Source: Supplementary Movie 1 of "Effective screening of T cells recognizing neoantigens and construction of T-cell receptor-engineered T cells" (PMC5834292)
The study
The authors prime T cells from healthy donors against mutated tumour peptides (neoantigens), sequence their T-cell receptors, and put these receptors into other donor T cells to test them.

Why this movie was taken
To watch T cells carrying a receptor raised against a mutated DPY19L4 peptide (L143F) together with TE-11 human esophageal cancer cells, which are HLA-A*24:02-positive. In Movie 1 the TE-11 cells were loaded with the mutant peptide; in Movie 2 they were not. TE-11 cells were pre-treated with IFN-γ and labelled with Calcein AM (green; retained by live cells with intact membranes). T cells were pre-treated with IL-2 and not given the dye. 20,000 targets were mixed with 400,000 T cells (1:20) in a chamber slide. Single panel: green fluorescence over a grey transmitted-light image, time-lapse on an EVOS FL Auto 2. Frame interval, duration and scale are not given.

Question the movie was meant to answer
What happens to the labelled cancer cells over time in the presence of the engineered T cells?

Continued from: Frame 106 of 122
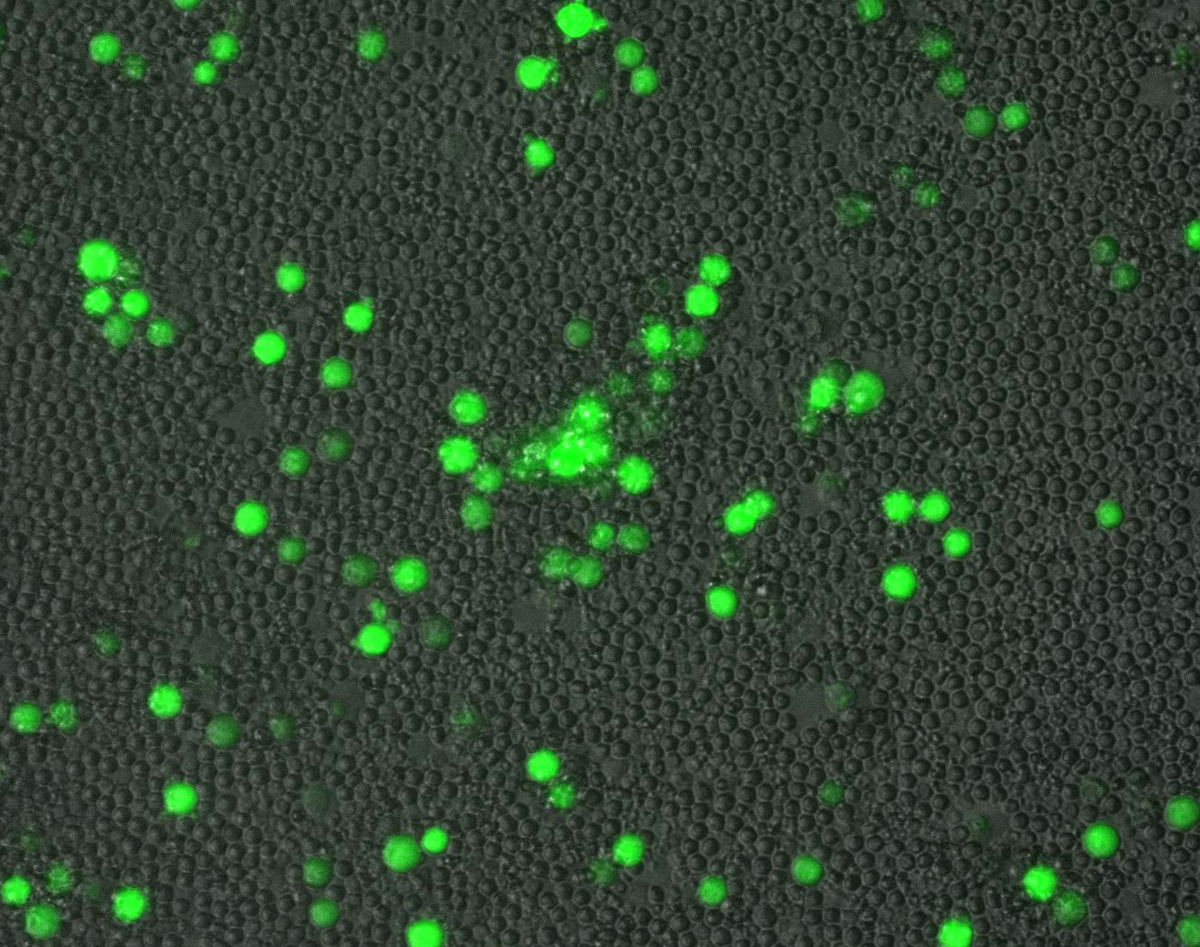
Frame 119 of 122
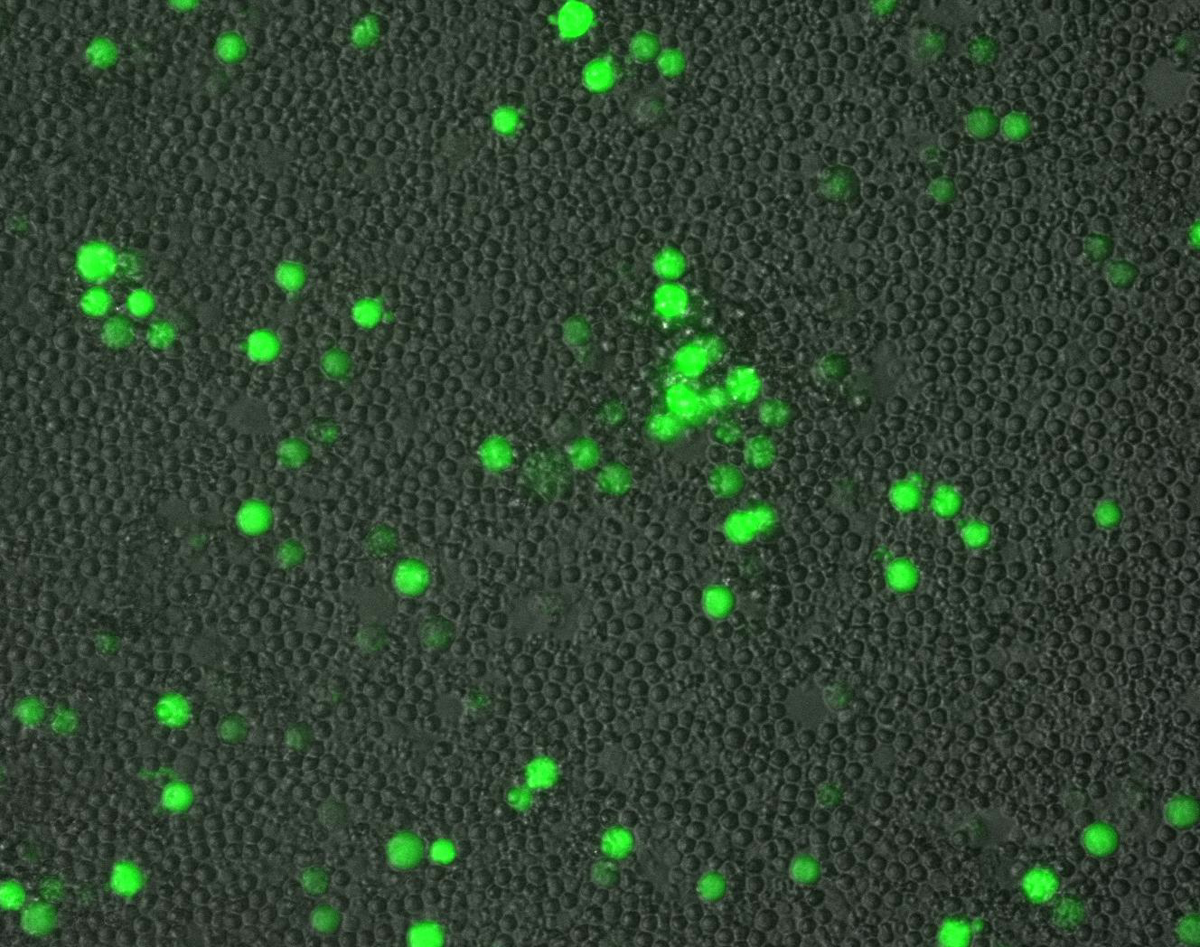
Killing has clearly accelerated: at least five TE-11 cells lose their calcein, inside the raft and away from it. Two touching targets near the raft are bright at frame 108. By 110 the larger has swollen and dimmed, and by 113 both have emptied, leaving a smooth, pale area beside an older, dim neighbour. A lone target far from the raft, which has carried a stalk-like, calcein-filled knob since the last note's interval, stays bright through frame 114. Then the knob and the cell body both swell and dim at 115 and are nearly gone by 117. Swelling with rapid dye loss fits lytic rupture, from perforin pores or late-stage apoptosis, and the long-lived knob favours the latter for the lone cell; the back-to-back deaths could be serial killing, but no synapse is resolved.

Raft members die more slowly. One roughens by 108, breaks up among scattered specks and fades, so those specks are probably blebs or debris. A scalloped one broadens, turns grainy and leaks over 113–119.

The raft meanwhile swings forward, and its core opens into distinct, bright cells. Much of its rough mass was therefore stacking, with shed debris from dying neighbours. Many targets still survive.

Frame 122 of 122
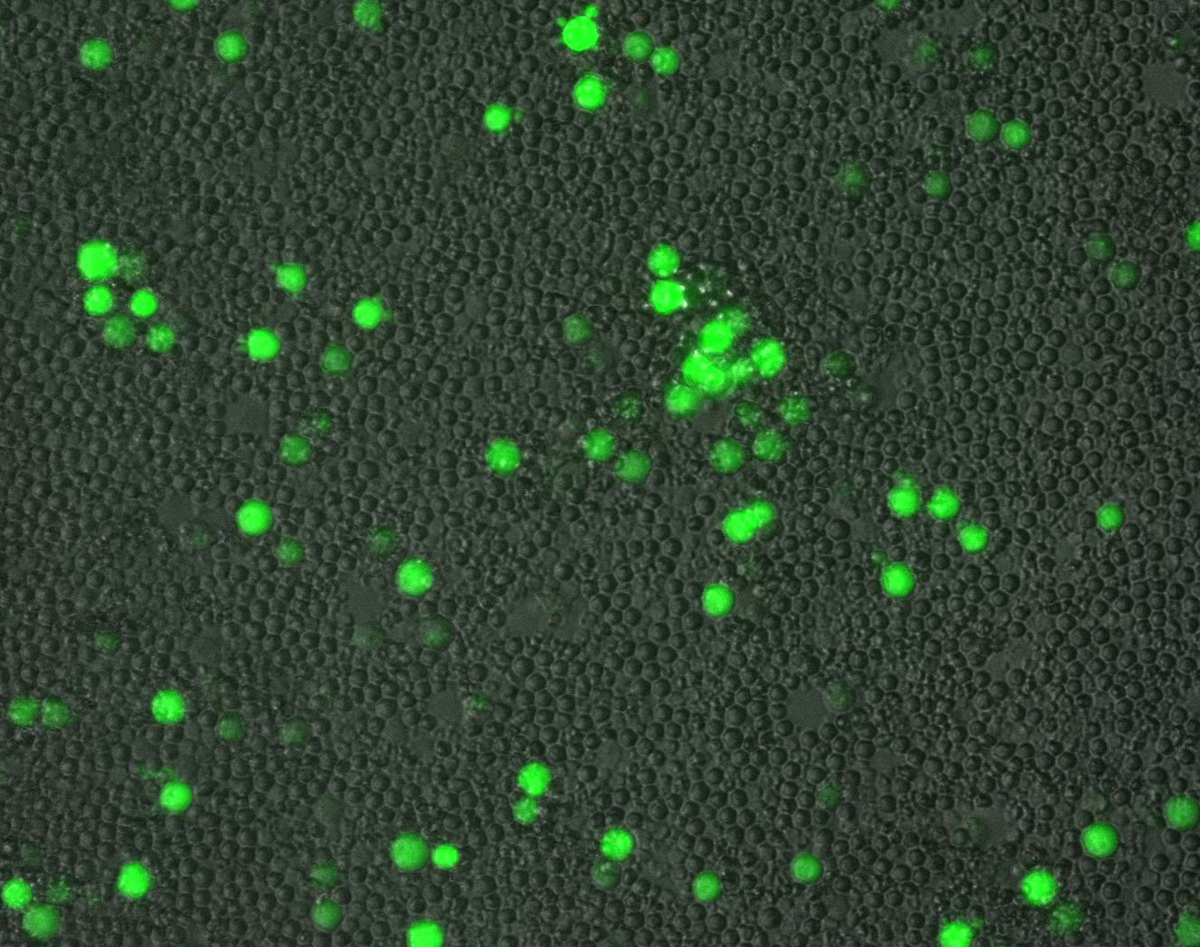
The attack is still running when the movie ends: one raft-side TE-11 cell finishes leaking while another, far from the raft, keeps blebbing without emptying. The broad, grainy target seen leaking in the last note dims further from frame 120 and is barely a ghost by 122, while its neighbours hold their calcein. The very bright target outside the raft shows several knobs around its edge, as it has on and off since about frame 96. It keeps its dye, which fits prolonged apoptotic blebbing that may precede rupture, although its death isn't seen.

The raft's core shifts as a group while the pair at its end hardly moves and the nearby overlapping targets below stay put, so the pulling, probably by T cells, remains local. Specks persist between core and pair, probably debris from earlier deaths.

Overall, killing was slow, asynchronous and late-accelerating, and dozens of targets survive with calcein. T-cell killing is the likeliest cause, but with no resolved synapse and no targets-only control, this movie alone can't show that it depended on the mutant peptide.

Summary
Engineered T cells surround the calcein-loaded TE-11 cells from the start, so killing depends on what follows contact: probably receptor recognition, then perforin and granzymes or death-receptor signalling. At frame 1 about 120 targets are round and bright. The first few lose calcein by frame 12. From frames 16 to 54 rearrangement outpaces death: targets gather, join a raft by frame 49 and are hauled across the carpet, probably by adhering, pulling T cells. Crowding partly reverses (frames 61–63), so it is not itself lethal.

Membrane failures resume around frames 57–60. One target blebs from about frame 73 and then empties over frames 81–86; others fade within a few frames, some after budding. Many more dim slowly: of 35 targets followed down to ghost level, 10 fell within about four frames and 20 took more than 15. Death reaches the raft by frames 99–106, and at least five targets lose dye over frames 108–119. At frame 122 about 64 still hold substantial calcein, many dimmer than at the start. Targets therefore die one by one, by blebbing, abrupt leakage or slow fading, increasingly often late.

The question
The labelled cancer cells are gathered and progressively damaged, and about half lose most of their dye, but killing is incomplete. The movie answers this clearly in descriptive terms: compare frames 1, 41, 86 and 122, with individual deaths at frames 58–59, 81–86, 94–96 and 108–117. Bright neighbours argue against bleaching as the cause of these abrupt losses.

It only partly answers whether the engineered T cells kill them. T-cell killing is likely, but no synapse is resolved and spontaneous death is not measured. The study's companion movie, the other peptide condition, starts with about the same number of targets (123) and loses more over the same number of frames: about 33 remain, against 64 here. If frame intervals match and mutant peptide drives killing, this is more likely the unloaded movie than the loaded one, contrary to the provisional label, and the deaths here would be peptide-independent or due to weak natural presentation. One well of each, with no label in the frames, cannot settle it.

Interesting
1. Many targets dim gradually without rupturing, including a pair near the edge of the view that fades steadily from frame 1 to 122. Slow fades are commoner here (20 of 35) than in the companion (13 of 37). This could be sublethal perforin damage, which solid-tumour cells can repair in other systems (PMC8410835), or calcein export, which MRP transporters can carry out (PMC2374556); bleaching may contribute, and the brightest cells are saturated, so dimming starts earlier than it shows. Confidence is high for the dimming, low for the cause. Add a membrane-impermeant DNA dye, an export inhibitor and a targets-only control.

2. Smooth, pale patches accumulate late (about 2 at frame 1, 14 at frame 122), and one is left at several calcein ghosts, as after the deaths at frames 81–86 and 94–96. They are probably ballooned bodies of lysed targets, suggesting a lytic end to death, perhaps gasdermin E cut by granzyme B or caspase-3 (PMC7794676); ordinary secondary necrosis would look alike. The companion gains similar patches as its targets die. Confidence is moderate, since some patches are gaps left behind moving groups. Test with a membrane dye, annexin V and gasdermin-deficient targets.

3. The raft moves collectively, yet deaths also occur outside it, and the companion, with more death, shows faster target movement per frame but only smaller groups. Large-scale gathering and killing may therefore be separable, with IFN-γ-raised ICAM-1 (reported in other tumour cells, PMC7811529) supporting aggregation without peptide. Confidence is high for the movement, low for the mechanism, because the undyed T cells' own motion beside the raft cannot be followed. Block LFA-1 or HLA class I, omit IFN-γ or peptide, and track labelled T cells.

